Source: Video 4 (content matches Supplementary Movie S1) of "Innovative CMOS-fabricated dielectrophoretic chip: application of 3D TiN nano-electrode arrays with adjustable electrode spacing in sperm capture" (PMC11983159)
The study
The authors place diluted Landrace boar semen on a chip with an array of nano-electrodes, apply an alternating voltage, and vary voltage, frequency and electrode spacing. Electrodes are grouped in 7 × 7 blocks of squares about 10 µm wide; inner (Central, C) and outer (Window, W) electrodes are chosen separately.

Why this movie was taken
To watch sperm under the field. The opening card reads: dead sperm in DEP (dielectrophoresis) buffer, W7+C1, movable space 70 µm, 3 MHz, 9 Vpp, playback 2X. Other clips, if present, may show sperm in other states. It is a light-microscope view without a described fluorescent marker; the chip pattern is the background. "On" presumably means voltage applied. Scale bar 10 µm; no clock is seen.

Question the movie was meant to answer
How, if at all, does the applied field affect the position and movement of the sperm shown?

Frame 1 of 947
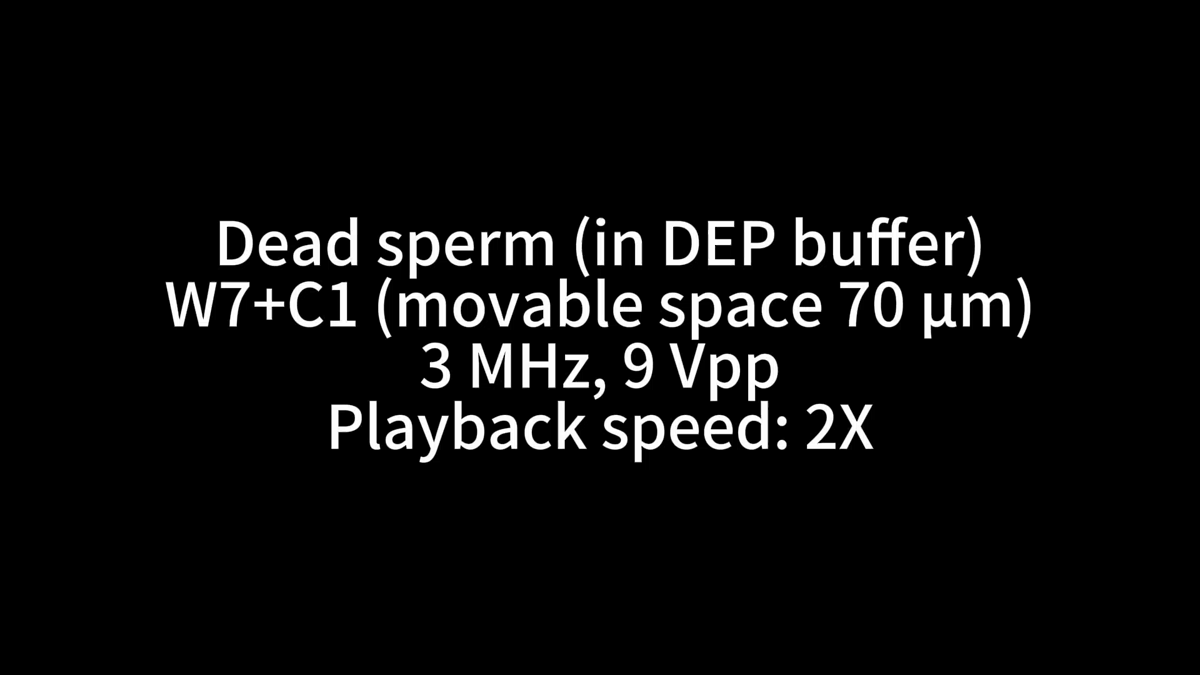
The cells under study are boar sperm, which the opening card says are dead; no cell is in view yet, so neither their condition nor their response to the field can be judged. A boar sperm has a flat, paddle-shaped head packed with condensed DNA, a midpiece wrapped in mitochondria, and a long flagellum, roughly 50 µm in total. In a living cell, ATP drives dynein motors that slide the flagellar microtubules and bend the tail, while an intact plasma membrane holds ions inside. A dead sperm cannot swim, so any movement should come from flow, Brownian motion, settling or the field itself.

The card gives 3 MHz and 9 Vpp, with a 70 µm movable space, slightly longer than one sperm. An uneven alternating field polarises a cell and pulls it toward strong field if it polarises more than the buffer, or pushes it away if less. At megahertz frequencies the field partly bypasses the thin insulating membrane, so the ions inside matter. Dead sperm with leaky membranes have probably lost ions to the buffer, which would weaken attraction, though the head and tail could still respond. The test is whether these passive cells shift, turn or stay put once voltage is applied, remembering that playback doubles apparent speed.

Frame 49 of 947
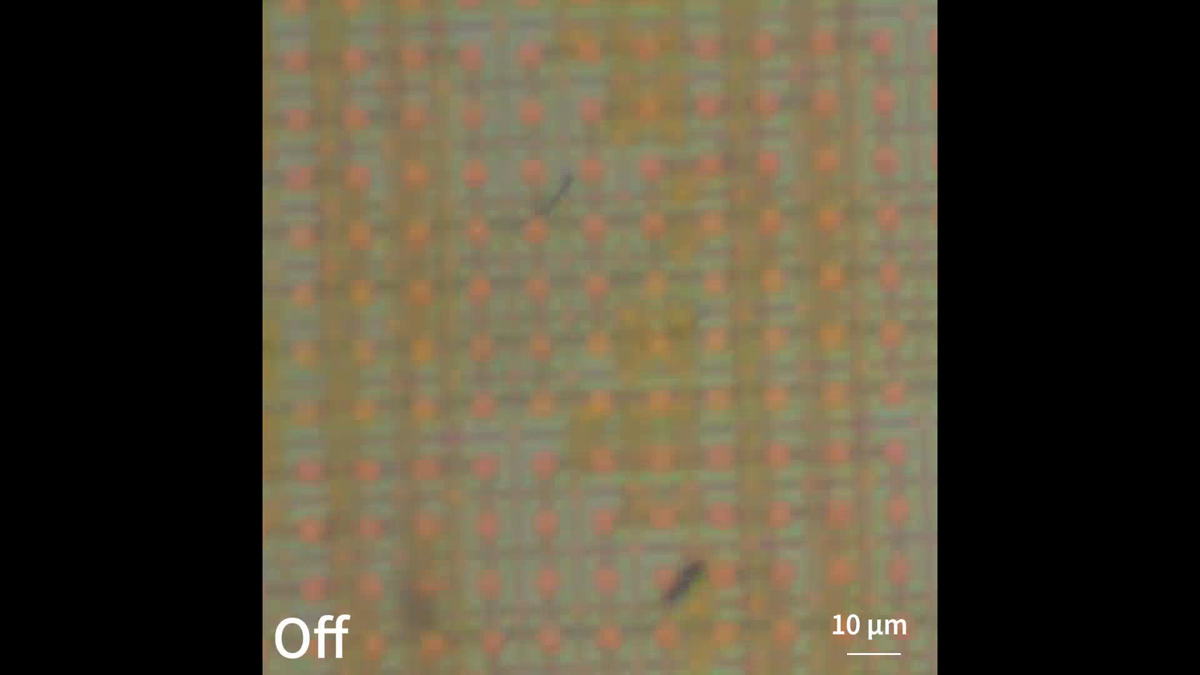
With the voltage labelled off, the sperm are in their baseline state: no electrical force should act on them, so only swimming, flow, settling, Brownian motion or sticking to the chip can set their position. Two dark, elongated bodies about 10 µm long lie between electrodes and are probably sperm. Unstained boar sperm heads average about 7.6 by 3.8 µm in other work (PMC6433247), so each body is probably a head plus part of the midpiece. One is slender and fainter, the other broader and darker. Because the head is a flattened paddle, this could mean one lies edge-on and the other tilted, though differences in focus could also explain it. A fainter, blurred body suggests further sperm at another height.

No flagellum can be followed with confidence; a tail well under 1 µm thick is easily lost against the patterned chip. This single view therefore neither confirms that the cells are dead nor shows whether they move. Their positions and slanted long axes give only a starting reference.

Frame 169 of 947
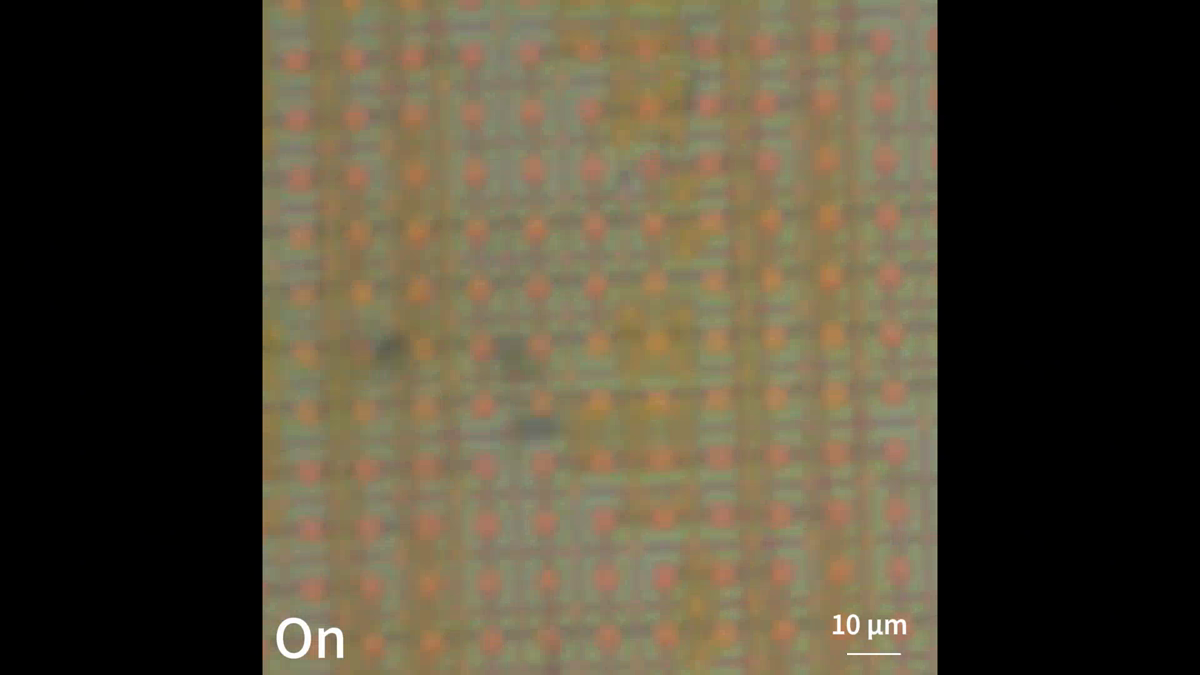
Most sperm in this "dead" test are swimming, and one slow body settles and stays only after the voltage comes on. Sharp heads cross the field along separate paths in different directions and flash between dark rod and faint blur every few frames, as rolling, flagellated cells do. Bulk flow would carry them together, so flow is not the main cause. The same traffic runs before the label changes to "On" at frame 79; with the field off, one head even turns within a few micrometres for about a dozen frames. The card's "dead" can therefore describe only a selected cell.

A faint, elongated body has probably been drifting slowly since before switch-on. Between about frames 97 and 137 it, or a swimmer crossing it, reaches a spot left of centre and becomes a compact body. From frame 151 to now that body moves less than 2 µm while others pass. Attraction to an electrode could hold it: boar sperm move toward such electrodes at 3 MHz in earlier work (PMC11473421). Settling or sticking of a dead cell fits equally well.

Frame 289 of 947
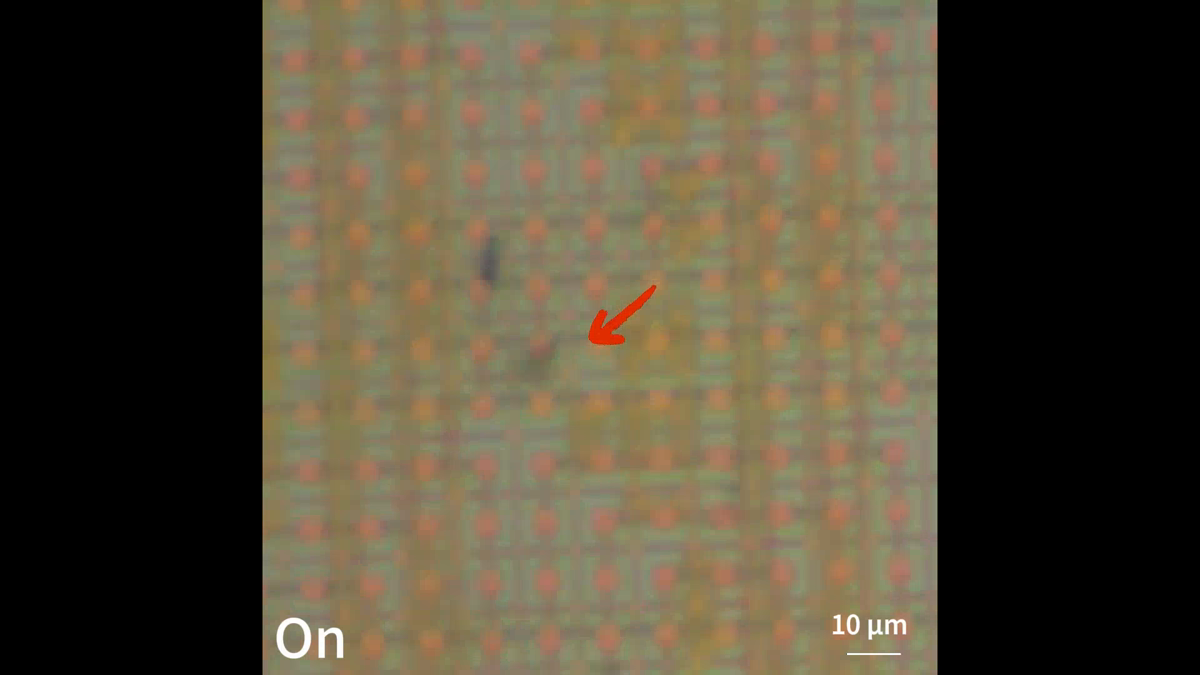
The compact, probably dead sperm stays at the spot where it settled, moving only about 4 µm net within an area about 6 µm wide while swimmers pass beside it. It is one cell throughout, because it remains visible at nearly the same place as others come and go. The authors' arrow first marks it at frame 269. It fades to a faint, broad blur and then slowly darkens again, without the rapid flashing of the passing heads. That slow change suggests a gradual shift in tilt or height, and the lack of rhythmic turning supports a sperm without a working flagellum.

Sharper, rod-shaped sperm travel past in different directions under the same field, so the voltage does not hold every cell that comes near. Weak field attraction needs little force to keep a cell that cannot swim, whereas flagellar thrust can overcome it. Contact with the chip or a stuck tail would also keep it there. Faint curved streaks, probably parts of flagella, sometimes lie beside the body, but whether they belong to it or to passing sperm is unclear. Release when the voltage is removed would favour the field over sticking.

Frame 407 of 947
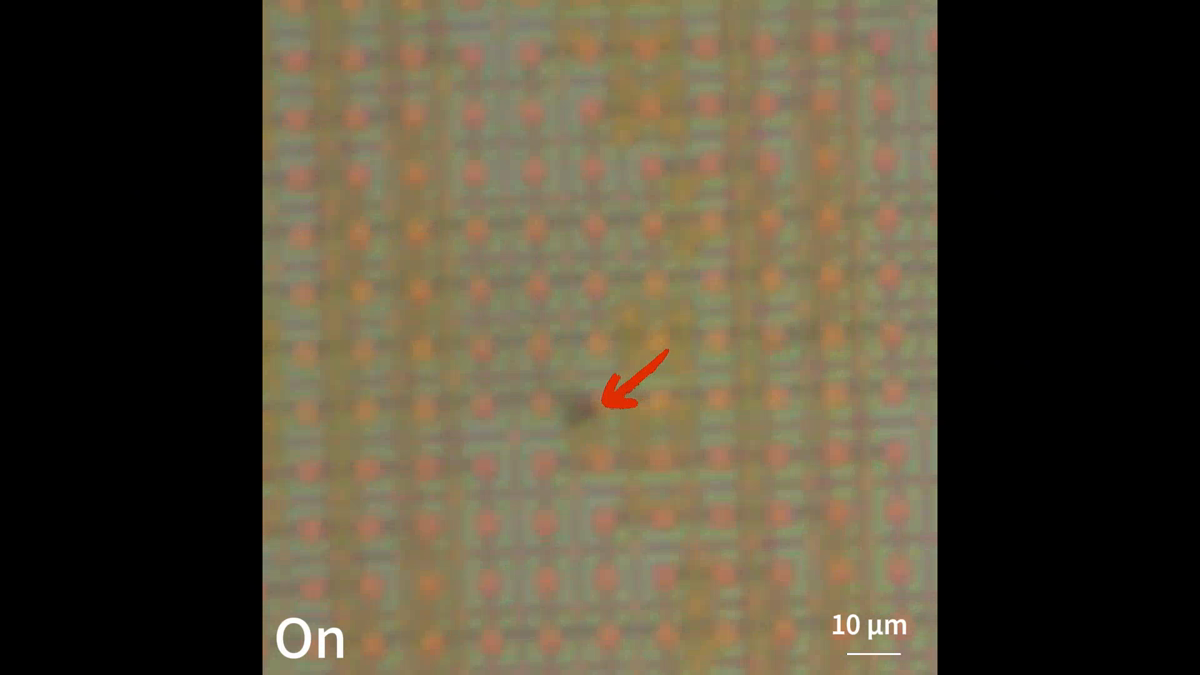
The arrowed dead sperm is not pinned: it creeps about 12 µm, roughly one electrode spacing, mostly in one diagonal direction, about half of it in the first 24 frames. Its steps are small, around half a micrometre every two frames, and it stays visible without interruption. This argues against a head firmly stuck to the chip; a tethered tail, weak contact, or a shallow field trap that local flow can drag it through remain possible.

The cell also turns, but slowly. Its long axis holds one slanted direction for tens of frames and then shifts by roughly 20–30° toward a more crosswise one, while the body gradually becomes somewhat darker. There is no tumbling or rhythmic rolling, so passive motion of a cell without a beating tail explains it well. Holding an axis for so long could mean that the field or surface contact limits rotation, but with no off period for this cell that is a guess. Meanwhile fast, flashing heads still cross the array along other paths, so live swimmers share this liquid and this voltage.

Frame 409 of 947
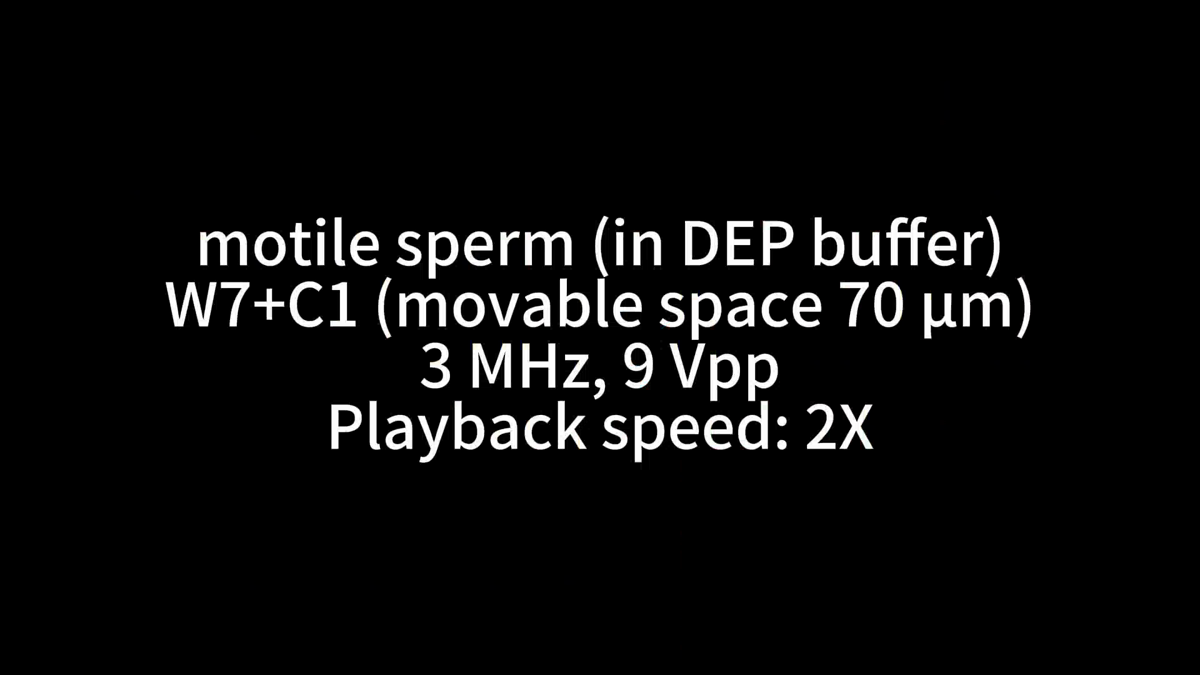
The dead-sperm test ends with the voltage still on, so the followed cell was never seen released, and whether the field or weak sticking slowed its creep stays unresolved. The comparison now moves to motile sperm, according to the new card; no cell is in view yet. Buffer, electrode setting, 3 MHz, 9 Vpp and 2X playback are unchanged, so the intended difference is the state of the cell. Because swimmers already crossed the "dead" clip, the card may name a chosen individual rather than a separate sample.

A motile sperm has ATP driving its dynein and, in general, a sealed membrane keeping ions inside. If the DEP buffer conducts poorly, that ion-rich interior should make the cell more polarisable at megahertz frequencies and more strongly drawn to field maxima than a leaky dead one. On a related chip, at most about 39% of boar sperm were counted as captured at 3 MHz and 9 Vpp (PMC11473421), so partial capture is the fair expectation. The flagellum can also push against that pull. Capture would show as swimming that stops near electrodes after switch-on, ideally with the tail still beating.

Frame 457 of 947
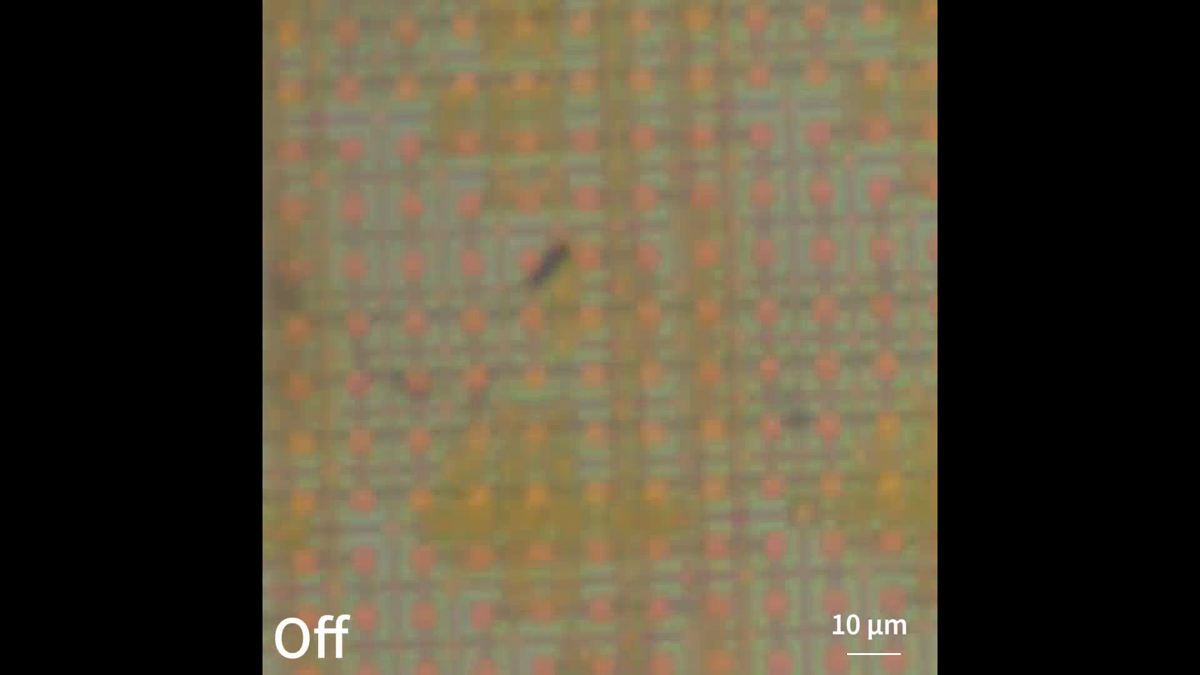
The motile test opens on the same sperm as the dead test: this view shows the same chip region, moved by about 64 µm, with the same dark, slanted rod that lay in the lower part of the first clip's opening view. The labels therefore pick out individuals from one sample, very probably from one recording, so buffer, flow and voltage are shared and only the chosen cell differs.

That rod is about 11 µm long and 3 µm wide, close to a boar sperm head seen nearly edge-on with part of the midpiece. With the voltage off it should be free to swim, but a single view cannot show whether it does. Swimming sperm commonly roll about their long axis, flashing between narrow and broad profiles, but a passive cell can also lie edge-on, so posture alone is not evidence of life. A few fainter, blurred bodies may be sperm at other heights. No flagellum is resolved here, so the beat must be inferred from the head's path and its changes of profile.

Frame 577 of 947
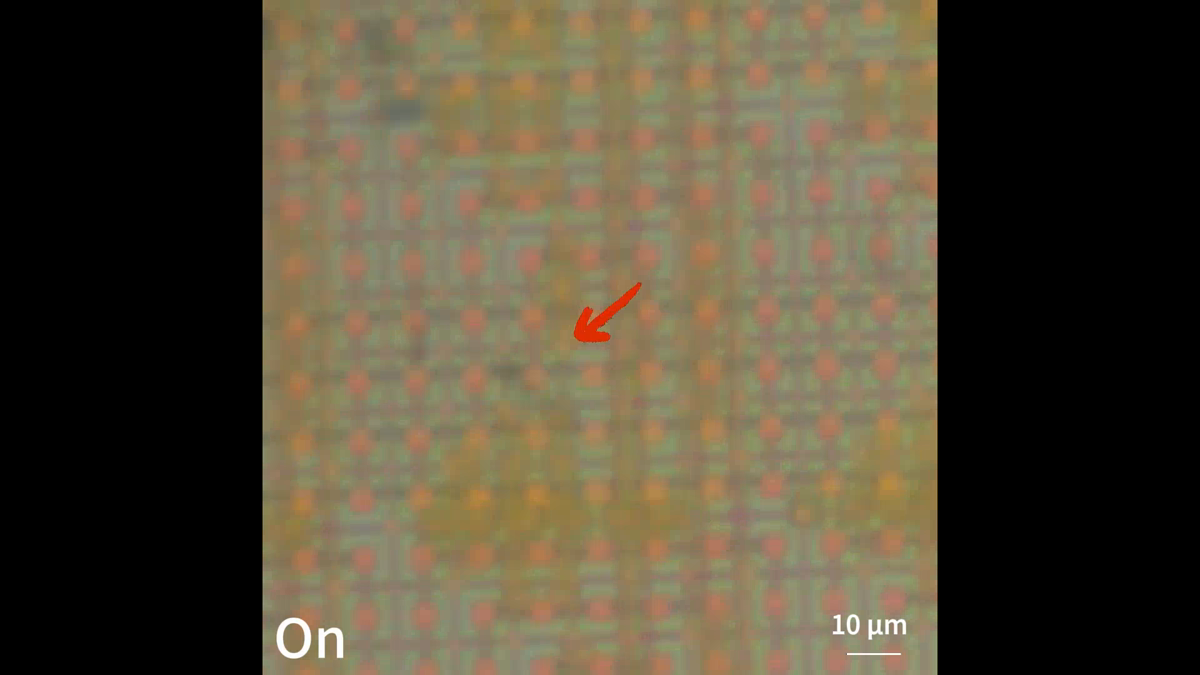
The followed motile sperm lingers and turns, and it probably did so before the field came on. With the voltage off, a head stays within a few micrometres for about 14 frames, then advances roughly 17 µm. It keeps moving for about another 10 µm after switch-on at frame 489. From about frame 501 it stays within roughly 10 by 13 µm, beside which the authors' arrow later appears. A sudden halt at switch-on is not seen, so confinement cannot be credited to the field.

Its head axis swings from crosswise to lengthwise and back about every 12–14 frames, while the head flashes between sharp rod and faint blur. A steady repeat like this points to a beating flagellum that rolls the head or drives it round a small circle. A tail held by the chip or an electrode would also keep the swing local. Near the upper edge, the body marked as dead in the first clip arrives and then sits almost still in the same liquid. Flow that left it in place is unlikely to swing this cell, so the motile sperm's turning is its own.

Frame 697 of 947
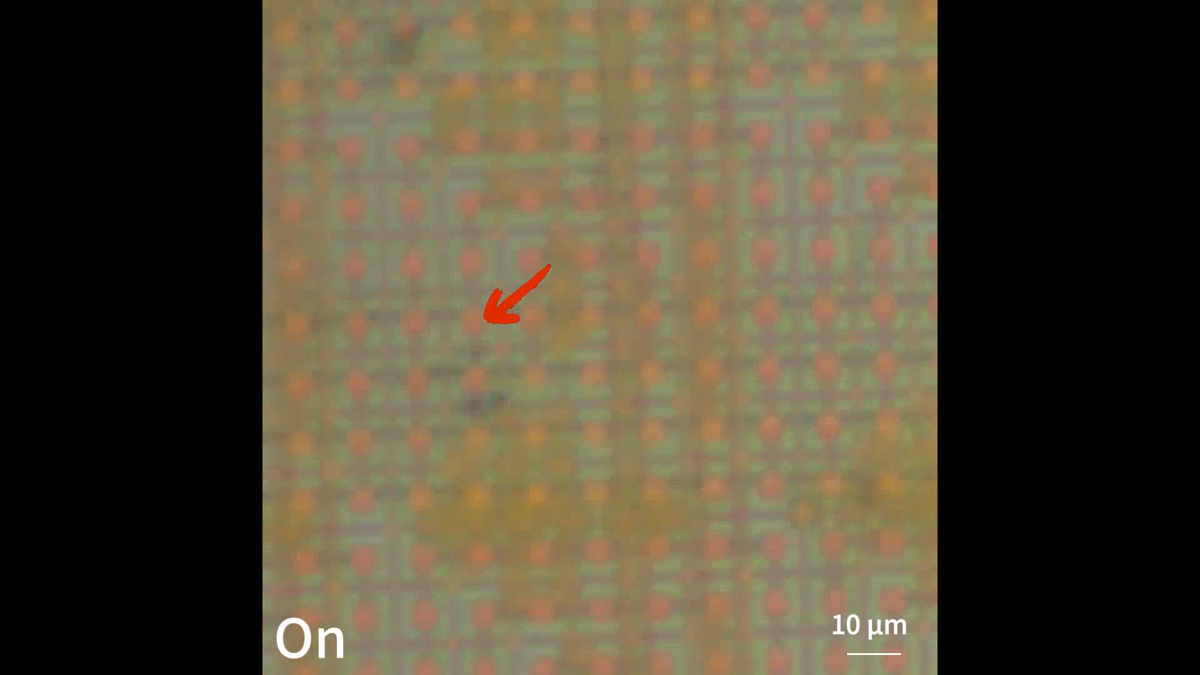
The followed motile sperm keeps turning within a small area as that area drifts slowly across the array. Over this interval its average position covers about 21 by 20 µm and ends about 14 µm from where it began, while other cells come and go. Its head moves about 4 µm every two frames, largely by swinging and turning, so little of the effort becomes forward travel. The cell marked as dead, visible near the upper edge, shifts only about 4 µm over the same stretch.

The head axis swings through crosswise, slanted and lengthwise positions again and again, and alternates between sharp rod and faint blur, so the field imposes no lasting alignment. Flagellar beating very probably drives this. Tight circling, a tail stuck to the chip, or an electrode weakly holding one part of the cell would each keep it local; on a related chip, heads were reported captured while the tail fluttered (PMC11473421). Because similar lingering was probably present before switch-on, field confinement is possible but not needed. Straight departure after switch-off would favour field confinement over a tether.

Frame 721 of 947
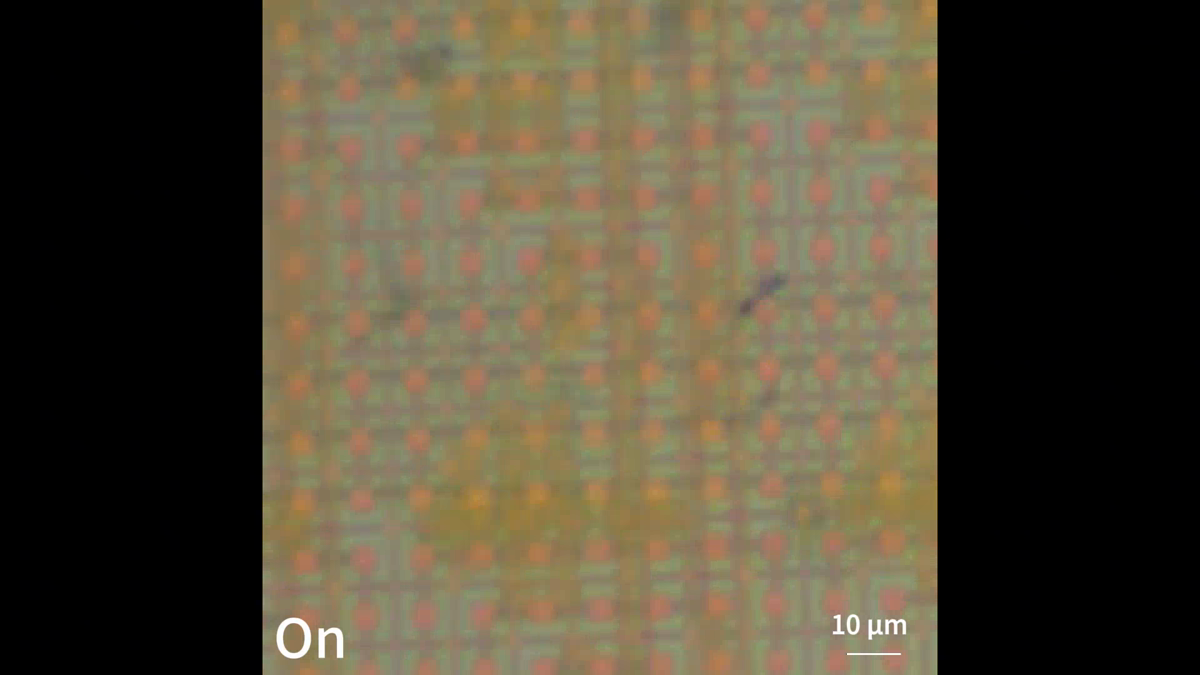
With the voltage still on, the motile sperm keeps turning beside the authors' arrow and then shifts about 15 µm back toward where it had been earlier. A second swimmer passes close by at first and moves away about 19 µm in eight frames, so the two can be confused; seen closely, the arrowed cell is the one that stays. It lies lengthwise as a sharp rod at frame 705, swings crosswise by the next view, fades, and reappears as a slanted rod. At frame 719 a faint streak trails behind the head, probably part of the flagellum, and by the last view the cell is a faint, elongated body. The arrow is already gone from frame 711.

The contrast between neighbours favours swimming: the dead cell near the upper edge creeps only about 6 µm, one swimmer crosses quickly, and the arrowed cell turns almost in place. Uniform drift would not produce all three, so flagellar thrust probably sets the difference. The turning cell remains in the region it has used since soon after switch-on, which fits loose confinement, a tether or circular swimming.

